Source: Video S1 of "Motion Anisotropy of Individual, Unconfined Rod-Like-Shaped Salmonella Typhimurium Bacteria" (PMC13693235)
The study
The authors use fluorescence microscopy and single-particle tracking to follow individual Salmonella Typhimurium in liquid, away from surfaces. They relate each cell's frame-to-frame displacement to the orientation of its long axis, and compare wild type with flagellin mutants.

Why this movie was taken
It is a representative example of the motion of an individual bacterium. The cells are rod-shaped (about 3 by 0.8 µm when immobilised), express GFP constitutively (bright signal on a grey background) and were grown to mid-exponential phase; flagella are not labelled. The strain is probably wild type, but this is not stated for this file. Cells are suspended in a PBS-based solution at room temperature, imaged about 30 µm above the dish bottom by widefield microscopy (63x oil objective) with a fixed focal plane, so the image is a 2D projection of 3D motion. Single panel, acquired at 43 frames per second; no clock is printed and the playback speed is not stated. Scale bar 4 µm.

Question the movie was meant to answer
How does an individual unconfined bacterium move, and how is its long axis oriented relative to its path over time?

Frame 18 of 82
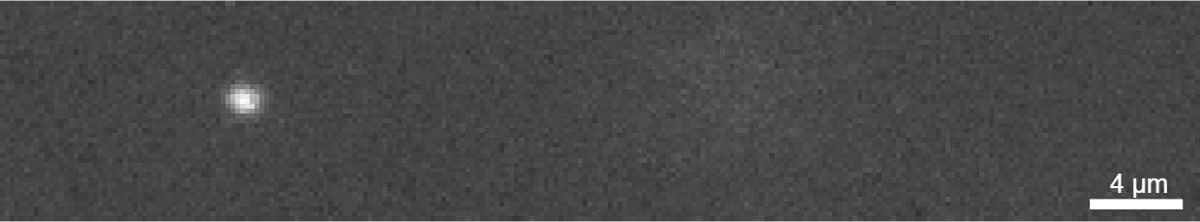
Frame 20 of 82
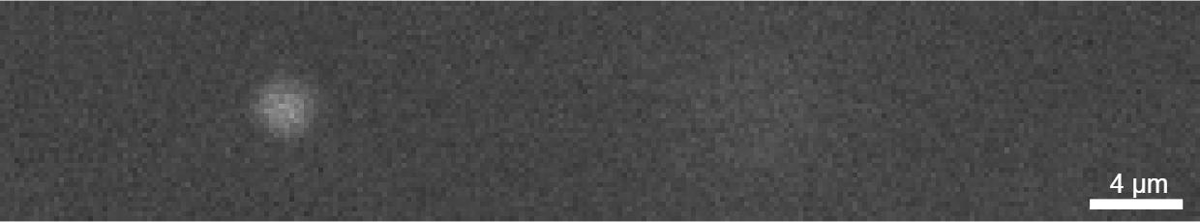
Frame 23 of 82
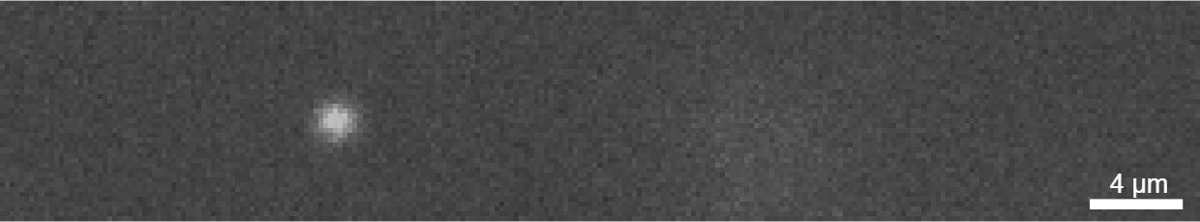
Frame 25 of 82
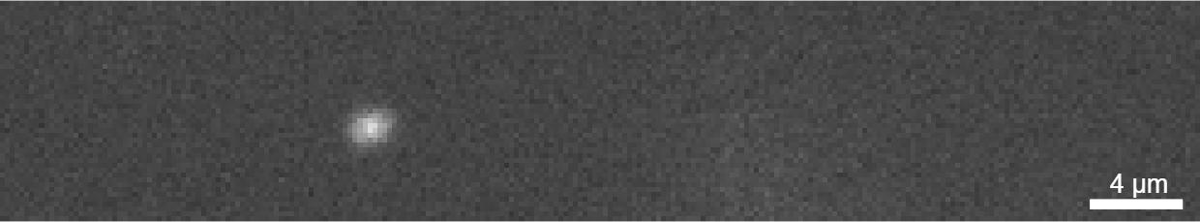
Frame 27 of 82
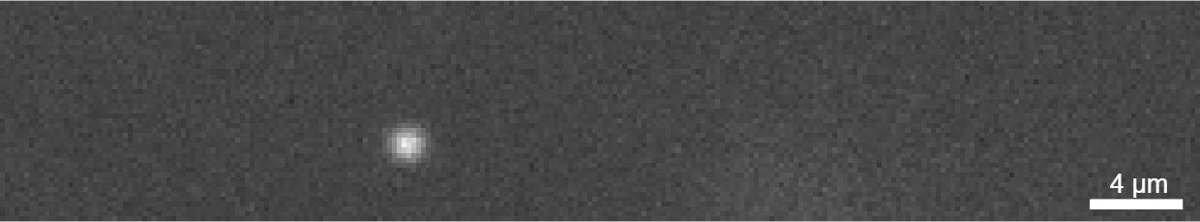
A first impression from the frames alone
The tracked swimmer looks far shorter than the stated 3 µm rod, possibly a very short cell or a minicell. Seen: the compact GFP image stays about 1.0-1.25 µm long in the in-focus frames 29-68 and never shows a long rod, although the projected axis swings widely. Saturation and forward blur should lengthen the image, not shorten it. The visible camera pixels are about 0.2 µm by the scale bar, plausible for a 63x system, so a gross scale error is unlikely. Established: swinging about a nearly in-plane course should sometimes lay a 3 µm rod flat. Inference: the cell is unusually short. A just-divided cell should still be about half the pre-division length, so a rare motile minicell is a speculative extreme; reductive shrinkage in PBS is another guess. A stubby body would have weak drag anisotropy, counter-rotate readily and wobble strongly, so it could account for the axis-path decoupling in this example.

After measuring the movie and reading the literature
One fast-swimming Salmonella looks unusually short
In all 40 sharp frames one swimming bacterium looks about 1 micrometre long instead of 3, most simply because it is a short but otherwise ordinary cell; a steadily tilted longer rod is not fully excluded, and neither a minicell nor shortness as the cause of its wobble is supported.

Two tests that would settle this cell's length could not be run: 3D imaging and a fit with the measured point spread. What follows concerns one cell.

The first reader noticed that the swimmer never looks like the 3 µm rod described for immobilised bacteria. That is confirmed in 40 of 40 near-focus frames: the image is 0.9-1.3 µm long at half maximum and about 0.8 µm wide. The scale agrees with the paper's ruler calibration to about 5%, and the same fit finds elongated bodies in S2 and S3.

A compact image could also come from a longer rod seen nearly end-on. Model images, with the depth, motion blur and clipping included, show that a 2 µm rod tilted by 60-70 degrees would match any single frame. If the body turns randomly, or precesses around its in-plane path, a 2 µm rod looks this short in at most 46% of frames and a 3 µm rod in at most 8%, against 35 of 35 observed; a 1.2 µm body does so in 88-96%. I did not simulate a long rod turning about the optical axis while moving sideways. That would fit too, but it means swimming broadside at 30 µm/s for nearly a second. I therefore favour a short body, at about 0.78.

A minicell is unlikely. The cell is at least as bright as most comparison cells, has normal width, and outpaces the reported peak average for engineered E. coli minicells. Brightness is weak evidence, since one S3 cell alone varied between 212 and 158 units. The paper's size histogram reaches such lengths, though some small objects may be debris, and other work puts S. Typhimurium singlets near 2 µm. The cell could be a recent daughter; why it is short is untested.

The reader's last step, that a stubby body accounts for the axis ignoring the path, is not supported: the paper lists S1-S3 as unaligned, and two of those three tracked cells are longer. Bright cells in the 250 fps movies are fairly compact, but less so, and those fits mix cells.

One question survives. The paper uses the opening angle only where the aspect ratio exceeds 1.75. My Gaussian fits of this cell never reached that, although two half-maximum masks came to 1.73, so length may influence the alignment score. I saw no plot of length against alignment, but several supplementary figures and all main figures were not viewed. The finding is a modest, mostly ordinary one: a short cell used as a representative example.

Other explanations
1. A 2-3 µm rod kept steep throughout, for example turning about the optical axis while moving sideways (about 0.15). For: matches every still image; such turning also gives all azimuths; the paper reports very large opening angles. Against: it must hold >=60-70 degrees for 0.8-0.9 s while travelling 27 µm in the plane at 30 µm/s near focus. Random orientation and precession about an in-plane path fail, but this vertical-axis case was not simulated and only 3D imaging would settle it.
2. Minicell (about 0.03, inside the short-cell reading). Against: light 256 units (frames 7-28) against 91 (S2 cell) and 158 (S3 cell, frames 21-49), with similar background and noise. Weakening this: the same S3 cell reads 212 in frames 9-12, a second S3 cell reads about 200-250, and display scaling is assumed equal. So S1 is not dim, but light is no reliable size measure. Speed 30 µm/s against a peak average near 16 µm/s for engineered E. coli minicells.
3. Just-divided short daughter: compatible, cannot be separated.
4. Shrinkage in PBS: no before/after pair; untested.
5. GFP filling only part of a longer cell (about 0.04): spot has full cell width and no dim extension was seen; clipping limits this.
6. Scale error: excluded.
7. Shortness causes the axis-path decoupling: not supported. The paper groups S1-S3 as unaligned, and 2 of those 3 tracked cells are longer.

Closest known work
Nearest: the source paper PMC13693235 (opened). Same cells; Figure S2 already contains lengths near 1.2 µm. Left as new: only that the Video S1 example appears to be one of them.
PMC9325389 (opened, passages): S. Typhimurium singlets about 2 µm, doublets 3-4 µm; bodies <=2 µm swim less straight near surfaces than bodies >3 µm. Same: length affects swimming in this species. Differs: near-surface path curvature, not axis-path alignment in bulk.
PMC12203475 (opened, passages): purified motile E. coli minicells, average speed peaking near 16 µm/s. Same: very small flagellated bodies swim. Differs: engineered, slower.
PMC6126814 and PMC7940165: abstracts seen in searches only.

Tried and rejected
Scale or binning error. Saturation hiding length (clipped pixels treated as lower bounds, and simulated with the same clipping). Random orientation or in-plane-path precession of a 2-3 µm rod. Minicell (disfavoured). Light as a size measure (rejected: it differs 2.8-fold between cells and 212 against 158 within one S3 cell). Frames 18-28 and 70 as length evidence (defocused). Not run: vertical-axis turning of a long rod, correlated-frame statistics, per-cell separation in the 250 fps movies.

